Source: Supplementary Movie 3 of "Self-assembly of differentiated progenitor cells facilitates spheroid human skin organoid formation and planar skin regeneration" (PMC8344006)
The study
The authors differentiate human induced pluripotent stem cells (hiPSCs) into keratinocytes, fibroblasts and endothelial cells, and test how these and the matching primary human cells organise in culture and after grafting onto mice.

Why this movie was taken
It belongs to the keratinocyte part, and follows hiPSCs in culture as ectoderm induction begins. In the protocol, hiPSC colonies derived from dermal fibroblasts or bone marrow are put in keratinocyte serum-free medium with retinoic acid and BMP-4 for 6 days, and transfected with stabilised FGF-7 (keratinocyte growth factor) mRNA on days 0 and 2. The caption gives no details, so the exact line, and whether these cells received FGF-7 or reporter mRNA, are unsure. Single panel, greyscale transmitted light (looks like phase contrast), no fluorescent marker shown. The printed clock runs from 0.0 to about 36.0 hours over 217 frames, so about 10 min per frame. Scale bar 100 µm.

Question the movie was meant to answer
Does the appearance of the hiPSC colony and its cells change after ectoderm induction is started, and if so how and when?

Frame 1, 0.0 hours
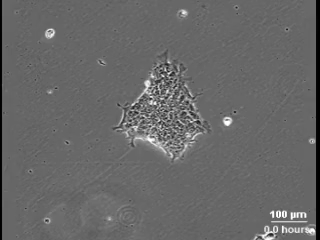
The hiPSCs here live as a single epithelial island, about 300 µm tall, in which small cells are packed so tightly that individual borders are hard to follow. In pluripotent colonies generally, E-cadherin junctions and a contractile actin belt hold neighbours together, while integrins grip the coated dish at the rim; OCT4, SOX2 and NANOG keep the cells undifferentiated and dividing. Ectoderm induction is meant to dismantle that state. In other work, BMP-4 steers cells away from neural fate and, with retinoic acid, toward keratin 8/18-positive surface ectoderm, which usually flattens and spreads as it does so. FGF-7 would act through the epithelial receptor FGFR2b, if these cells received it. The movie asks whether and when such a change of form appears.

At the start, the colony is still compact. Its edge bows inward between pointed corners and short, branched protrusions, as expected if contractile tension pulls the margin taut between a few adhesion sites. Border cells at those corners extend thin, flat processes, so some are already probing the substrate. The isolated round, bright cells nearby are poorly attached, probably dying or left over from plating. Phase contrast shows shape only, so fate cannot be read here.

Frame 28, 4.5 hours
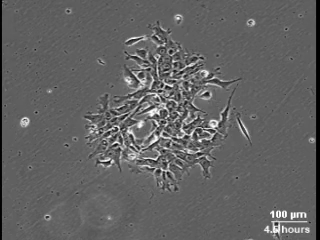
The colony is loosening from a tensed epithelial island into a spread, motile sheet. The change starts within minutes: single outlines already show at 0.2 hours, and by 0.7 hours the inward-bowed margin has given way to protruding cells all round. The area under cells grows by roughly half in those 0.7 hours and more than doubles by 4.5 hours, when the colony spans about 480 µm from top to bottom, too large a gain for division alone. Cells flatten and stretch until some nuclei show, and a gap opens in the interior from about 2.5 hours, beside a bright, rounded cell. A few spindle-shaped cells separate at the edge from about 2.7 hours, one now wholly free.

Such speed points to altered adhesion and contractility before any new fate programme. Keratinocyte serum-free media are usually low in calcium, which E-cadherin needs, so the medium change may have weakened junctions and freed Rac-driven protrusion. Leftover ROCK inhibitor could look similar: blocking Rho-ROCK-myosin signalling dissolves contacts between mouse embryonic stem cells and makes them motile (PMC2500174). The elongated shapes resemble partial scattering, but do not establish EMT or ectoderm. A cell at the top rounds at 2.0 hours and has become two flat, parallel cells by 3.3, probably a division; other bright cells inside could be dividing or dying.

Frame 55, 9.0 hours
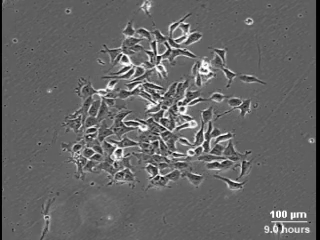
The sheet is breaking into a loose network of individually moving cells. Its outer spread has slowed: it widens from roughly 430 to 560 µm while its height barely changes, so much of the loosening is internal. Cells pull apart and gaps open, nearly isolating the upper group by about 8 hours. Some gaps refill as neighbours crawl in, so this is continual rearrangement rather than simple tearing.

The cells also divide in a burst. Between about 5.8 and 6.8 hours at least five, at the top, centre and lower left, round up brightly; several become pairs, the topmost by 6.7, and most have flattened by about 7. Such clustering suggests loose cell-cycle synchrony, and it shows that weakened contacts do not stop mitosis.

Many cells stay joined by thin processes, so junctions are probably weakened but not all lost. The response is uneven: cells on the upper and right sides become spindle-shaped or free, while those at the left margin stay together, broader and polygonal, with short spikes at the edge. Local crowding or early differences in state could explain this. The persistent bright, lumpy cluster at upper right looks more like dying cells. BMP-SMAD transcription could contribute by now, but shape cannot show ectodermal commitment.

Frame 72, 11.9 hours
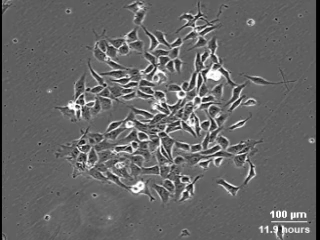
The cells keep dividing while they scatter, so loosening has not taken them out of the cell cycle. On the right side at least three cells round up, pinch into bright pairs and flatten again. The clearest, near the lower right, is round at 10.9 hours, a pair at 11.2, and two small, flattening daughters by 11.4; one just above it is a pair at 10.7 and flat by 11.0. Mitotic cells round up through cortical tension and partial loss of focal adhesions, then respread, which fits healthy, cycling cells. The bright cluster at upper right never resolves this way, supporting death.

The network grows modestly outward, mainly at the top, while neighbours continually exchange places. Gaps toward the lower edge refill. The left margin, earlier the most cohesive, splits into upper and lower groups by about 11.4 hours, so its cohesion was delayed loosening rather than a stable difference. The lower group still holds broad, contacting cells, and thin processes elsewhere suggest contacts persist. Nothing yet looks like a keratinocyte sheet, and fate remains unreadable.

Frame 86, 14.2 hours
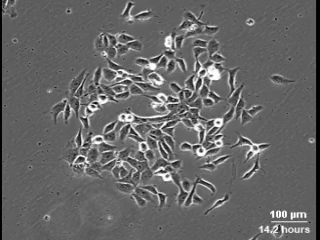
The cells are dividing more often while the network pulls further apart internally, and its outer extent hardly changes. The clearest division is a free cell at the lower right: it rounds up by 12.2 hours, is a bright pair by 13.0, and its daughters have flattened by 13.4 and drifted apart by 13.9. This mother had no neighbours in contact, so mitosis here does not need colony contact. A cell at the lower left margin also divides, and round cells roughly double in number by 14.2 hours. That is probably loose cell-cycle synchrony, perhaps from plating or the medium change, though some may be detaching or dying.

The interior gaps widen, and elongated cells align along the edge of the central one, as expected if tension runs through their remaining contacts. The topmost cells lose their bridge to the colony between 13.4 and 13.9 hours. In contrast, the upper-left group separates as a compact, smoother-edged island, so its cells still hold together. Partial scattering fits better than complete EMT; fate remains unreadable.

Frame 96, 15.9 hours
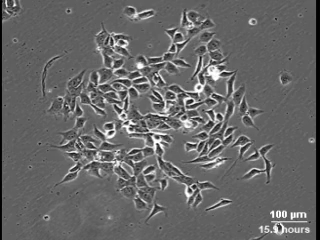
The cells have largely finished the burst of rounding and are back on the dish, exchanging neighbours. The many round cells at 14.2 hours fall to a handful by about 15 hours. One on the right side stays round until 15.0 hours, is a pair by 15.4 and has flattened by 15.5, so mitosis now explains much of the rounding better than detachment. The bright upper-right cluster still persists, consistent with death.

With more cells spread, the network remodels rather than expands. Cells crawl into the central gap until it is much smaller, while space opens below the central band and a strand of elongated cells bridges toward the lower right. Such strands probably carry tension through surviving contacts. The upper-left island, which I called separated, is relinked by a column of cells and now extends spikes, so its isolation was temporary. At the lower left, once-broad cells stretch outward.

The long curved filament arriving from the upper left moves too fast for a crawling cell and is probably drifting. Keratinocyte-like order remains absent.

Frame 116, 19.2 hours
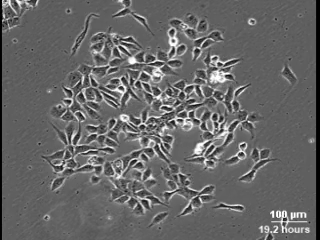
The cells are now adding numbers inside a network whose outer reach grows only slowly, so division and local crawling matter more than spreading. Mitosis continues in small local bursts. Several cells at the lower left round up around 17 to 17.5 hours and are mostly flat by 18. They then converge with their neighbours, and from about 18.5 hours tapered cells radiate from one point as a star. Probably actomyosin pulls through junctions at the shared core while outer ends grip the dish. It need not be a neural rosette, since no lumen or polarity is visible.

A cell on the lower right rounds by 18.2 hours and is a pair by 18.5, still two small, round daughters at 19.2. In contrast, a speckled, elongated cell nearby shrinks into a lumpy ball by 17.0 hours without forming a visible pair, which suggests blebbing and death.

The dense central band loses its straight, taut upper edge by about 17.5 hours, while the gap below it widens, probably as tension shifts to other contacts. The upper-left group merges more broadly with its neighbours, again showing that separation is reversible. A free spindle cell at the lower right stretches to about 110 µm, then shortens, as expected when its rear or front releases. Neither stable cobblestone order nor ectodermal identity is evident.

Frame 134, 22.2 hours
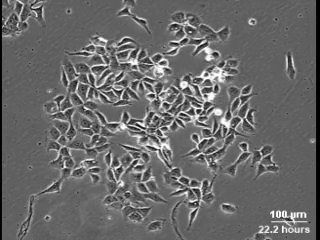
The cells are still dividing while their contacts break and re-form, and the outer reach of the network grows only slowly. In the small lower-right group, a cell rounds at 19.7 hours, is a bright pair by 20.0, and has flattened by 20.7, taking the group from four to five touching cells. Above the upper gap, another rounds by 20.7 hours and its daughters respread by 21.7, joining a thin strand to the top group as that gap widens. Growth is therefore feeding rearrangement more than expansion.

The lower-left star stays clear until about 20.3 hours and loosens by 21.2, so gathered tension is released within a few hours. Several drawn-out cells on the left become broader and polygonal, probably as protrusions retract and contacts rebuild. In the top group, about five cells still radiate around a small bright core. The free lower-right spindle lengthens until about 20.7 hours, then shortens to a compact oval, as rear release would produce.

The filament passing along the left margin keeps its form while it tilts back and forth and travels more than 500 µm in about 3 hours, so it is drifting rather than crawling. A similar one lodges at the lower edge by 21.7 hours. Ectodermal fate remains unreadable.

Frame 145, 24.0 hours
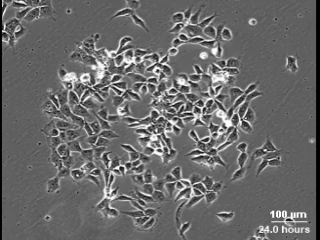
The cells now change partners faster than the network changes size, and pulling forces seem to run through the contacts that remain. In the lower-left region a gap opens by about 23.4 hours, and the cells beside it draw into a narrow, bright strand that still joins two groups at 24.0. Such thickening fits contraction along surviving junctions. Meanwhile the top group regains a bridge to the main network by 23.7 hours, and the left margin fills into a broader, more continuous sheet, so cohesion is being rebuilt locally.

At the upper left, broad cells taper toward at least two shared points from about 23 hours, a second place where tension seems to gather at a vertex, as in the earlier lower-left star. Just above them a flat cell rounds by 23.5 hours, and several bright, round cells crowd the edge by 24.0. They could be another mitotic cluster or detaching cells, since none has yet resolved into clear daughters. Ectodermal fate remains unreadable.

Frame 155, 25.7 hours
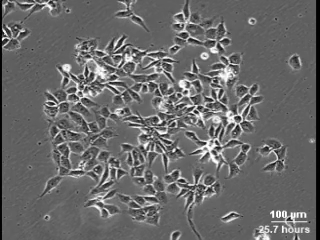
The star-shaped clusters now multiply and sharpen, so more of the network's tension gathers at shared points. At the upper left, a cell round at 24.0 hours resolves by about 24.5 into slim cells that join the existing star, probably its daughters, and by 24.8 many tapered cells radiate from the core. Right of the lower centre, loosely arranged cells converge by 24.9 hours. By 25.7 hours they radiate from a bright, thickened core, with tapered ends pointing outward. A similar fan forms below the central band, and a weaker one in the lower-right group. Probably actomyosin contracts through rebuilt junctions at each core while outer ends still grip the dish; weakening substrate adhesion would look similar. Still no lumen or polarity marks them as neural rosettes.

The lower-left strand relaxes into separate elongated cells by 24.5 hours, so its contraction was reversible. A cell at the right of the top group rounds by 24.4 hours and probably divides by 24.5. One of the round upper-left cells instead stays a bright ball at the edge, which suggests failed respreading or detachment. Outer reach is unchanged, and ectodermal identity remains unreadable.

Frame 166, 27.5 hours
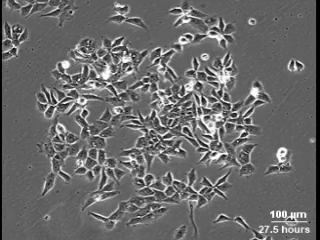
The cells use their star-shaped clusters as passing arrangements, gathering and releasing tension without settling into a stable structure. The bright star right of the lower centre loosens from about 26.4 hours, and by 27.5 its cells have merged into slanting rows. The fan below the central band spreads sideways into a chain that joins the lower-left groups. Meanwhile new fans form at the left margin, in the top group and at the lower right. Probably junctional contraction repeatedly gives way to renewed crawling and grip on the dish, which argues further against neural rosettes.

Isolated cells still cycle: the lower-right spindle rounds by 26.0 hours, is a pair by 26.4, and its daughters have flattened and separated by 26.7. The free cell at the far right is round by 26.9 and has two daughters by 27.5. So elongation and loss of contact do not mark exit from the cycle.

A gap cuts into the recently rebuilt left sheet, so that cohesion was temporary. Ectodermal fate remains unreadable.

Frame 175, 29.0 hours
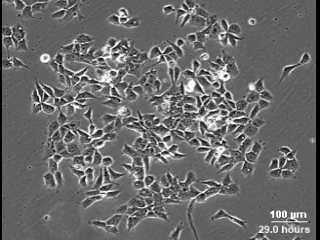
The cells are now filling out small islands by dividing and then keeping their daughters in contact, so growth is rebuilding local cohesion. The group at the far lower right shows this best: its bright, rounded cells flatten by 28.4 hours, and at 29.0 about seven or eight broad, polygonal cells touch around a small gap. Above it, the isolated daughters elongate and stay linked by a thin process, so new contacts probably begin between sisters. At the top, a cell round at 28.4 hours is a pair by 28.7.

Elsewhere tension keeps shifting. The lower-right star collapses into a band by 28.4 hours, while the left-margin fan persists, so these clusters are not equally brief. The top group's bridge thins and looks broken by 29.0.

A round cell leaves the upper-left edge and drifts outward without dividing, which suggests detachment. These islands resemble simple epithelium, but lasting order and ectodermal identity remain unproven.

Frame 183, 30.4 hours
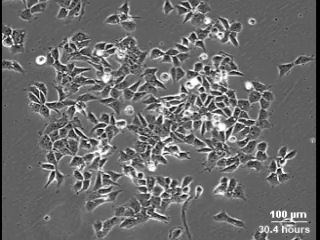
The cells are pulling hard enough on their remaining contacts to break some of them, and new crawling then repairs part of the damage. The bridge along the lower edge thickens into a bright node by 29.5 hours, stretches to a thin strand by 29.9, and has parted by 30.2. A small, compact group is left alone on its right, and a rounded cell at its left end suggests recoil after the junction or its grip on the dish gave way. The left-central gap follows a milder course: it opens with taut, bright edges by 29.4 hours, then shrinks as cells move back in. The top group is relinked by a chain of cells.

The far lower-right island, which I likened to simple epithelium, draws into tapered cells around a bright core by 30.4 hours, so its cohesion was temporary. Division still adds members: a cell at the lower-left edge is round by 29.4 hours, a pair by 29.9, and has two tapered daughters by 30.2. A bright clump beside the persistent upper-right cluster looks paired at 29.9 hours, but it was already bright before this interval and does not respread, so death is likelier there. Outer reach barely changes, and ectodermal identity remains unreadable.

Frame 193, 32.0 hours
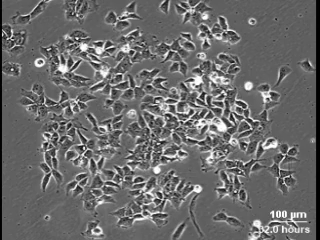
The cells gather tension into a star inside the dense right-hand sheet, showing that these arrangements do not need a free edge. Tapered cells converge on one point by about 30.9 hours and still radiate from it at 32.0. Probably actomyosin pulls through junctions at the shared vertex, although crowding could also wedge the cells together. Without a visible lumen, calling it a neural rosette would be a guess. A second fan draws around a bright core at the upper left by 32.0 hours.

Crawling meanwhile restores contacts elsewhere. The group stranded by the broken lower bridge meets the network above it, and the far lower-right star opens into a chain reaching toward the right margin. The linked pair at the far right instead parts by 31.5 hours.

A right-margin cell rounds by 31.5 hours, pressed against a darker, spread neighbour, and the two together look lobed by 32.0. This could be a division or two cells in contact, since no separate daughters are clear. Stable cobblestone order is still absent, and ectodermal identity unreadable.

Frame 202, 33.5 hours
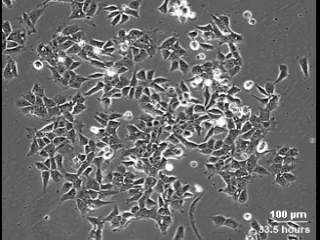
The cells hold tension at the star inside the right-hand sheet: tapered cells still meet at one point from 32.2 until about 33.0 hours, so it has lasted more than two hours. By 33.5 fewer cells share that vertex, and the cells below form an arched band around loosened tissue. Probably pulling on shared junctions outlasts individual contacts until some slip, passing the load to the arch. Such turnover still favours a mechanical cluster over a neural rosette.

Division also supplies new members. In the top group a bright pair appears by 32.5 hours, and by 33.4 about six or seven flat cells form a fan where there were four. The neighbouring group instead becomes a clump of round cells, either cycling or losing grip.

Crawling joins the lower groups into a more continuous edge, while the far lower-right chain compacts into an island. At the right margin two round bodies touch at 32.5 hours, but by 32.7 only one stays round, and its outline looks ragged by 33.0 before it smooths to an oval. One body may simply be the neighbour it was pressed against, so division, blebbing or detachment all remain possible. Fate remains unreadable.

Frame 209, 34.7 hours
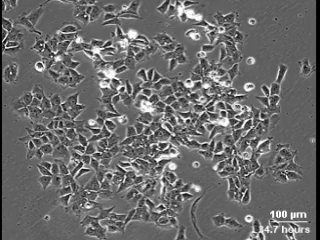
The cells convert part of the stretched central band into a patch of broader, polygonal neighbours, so pulling gives way to packing. By 34.4 hours many have clear shared borders, and loosened tissue under the former arch has largely filled by 34.7. Probably the cells relax and rebuild junctions as crawling closes space. This is the most cobblestone-like patch for some time, but earlier ones were temporary.

At the patch's left rim, cells brighten and elongate by 34.4 hours, then form a lumpy clump by 34.7. They could be contracting, dividing or blebbing before death; no daughters are clear. The band meanwhile lets go of tissue on its left, while a column of cells, bridging downward since 33.7 hours, encloses the central gap. Three or four tapered cells keep a fan at the band's upper edge.

The round right-margin cell is still bright at 34.5 hours, and a flat cell occupies its place by 34.7, so it probably respread rather than died. Staying round for about three hours is long for an ordinary mitosis, so weak grip on the dish may have delayed it. Ectodermal identity remains unreadable.

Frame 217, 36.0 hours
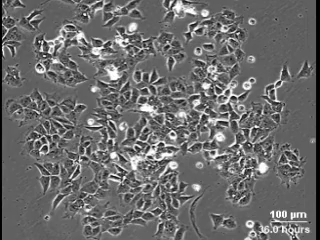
The cells end the movie still cycling and still trading contacts, with no lasting tissue order. At the upper-left corner a flat cell rounds by 35.2 hours, is a bright pair by 35.5, and has two tapered, respread daughters by 35.9. The central patch keeps many polygonal neighbours but grows more irregular, while the fan at its upper edge persists. The far lower-right cells pull in from about 35.2 hours into an island of tightly joined cells with a spiky, probing rim, probably as junctions contract inside while the rim grips the dish. The lumpy clump at the patch's left rim shrinks without clear daughters, so death is now likelier than division.

Over 36 hours, the clearest answer is that form changed early: the compact colony loosened within the first hours, then became a proliferating, partly scattered network. Low calcium, induction factors or plating could each contribute, and no untreated control is shown. Ectodermal identity needs markers such as keratin 18 or p63.

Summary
The hiPSCs change from a tensed epithelial colony into a motile, dividing network that later fills in. At 0.0 hours, tightly packed cells pull the margin inward between a few adhesive corners. By 0.7 hours cells protrude all round, and by about 4.5 hours they have flattened and the area under cells has more than doubled. By 9 to 14 hours gaps divide the colony and many edge cells are spindle-shaped or free, as expected if junctions weaken while integrin-based crawling continues.

The cells keep dividing, with bursts of rounding near 6 and 14.2 hours, and daughters usually respread within about an hour. From about 18.5 hours tension probably gathers in stars, and later also in bridges, as contacts break and re-form. By 36.0 hours division and crawling have closed much of the network: cell cover of the central region, lowest near 88% at 14.2 hours, is about 95%. More cells are polygonal and touching, so cohesion partly returns, although individual patches do not last. Some added cells come from groups entering at the upper left, so not all growth belongs to the original colony.

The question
Yes, appearance changes, but the movie answers only partly. The when and how are clear: compared with 0.0 hours, the colony has loosened by 0.7 to 4.5 hours, and at 14.2 hours it is an open network of larger, individually outlined, often elongated cells. The frames at 24.0, 30.4 and 36.0 hours show denser, more polygonal neighbours, but no stable keratinocyte-like cobblestone. The cause is not shown. Low calcium, plating, retinoic acid with BMP-4, or FGF-7 could each contribute, and this movie has no matched control. In the paper's Supplementary Movie 2, GFP-expressing hiPSCs labelled as kept in mTeSR stay in cohesive, expanding colonies for more than a day, so such scattering is not inevitable in culture; but only some cells there are lit, and the setup differs. Without markers, neither loss of pluripotency nor ectodermal identity can be read. Contacts can be lost without fate change: hiPSCs with E-cadherin blocked recovered and kept pluripotency markers (PMC5428320). Induction is planned for 6 days, so this covers only its beginning.

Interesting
First, the margin loosens within 0.7 hours, probably too fast for a new fate programme. A direct effect on junctions or contractility seems likely (moderately sure); blocking ROCK alone makes mouse embryonic stem cells part and crawl (PMC2500174). Swapping calcium level, induction factors and ROCK inhibitor separately, with live E-cadherin imaging, would test this.

Second, isolated cells survive and divide, at about 13.0, 26.4 and 27.5 hours. Dissociated human pluripotent cells often die through ROCK activity (PMC10787008), so these cells may have lost that sensitivity, been protected by gradual separation, or carried leftover ROCK inhibitor. The divisions are fairly certain, the explanation is not. Tracking OCT4 and keratin 18 reporters with caspase and myosin activity would help.

Third, cells form star-shaped clusters from about 18.5 hours, lasting from under two hours to several, and new daughters can join them. They probably mark shared tension rather than neural rosettes (moderately sure). Laser cutting and myosin inhibition would test tension. ZO-1 and PAX6 staining would test for rosettes.

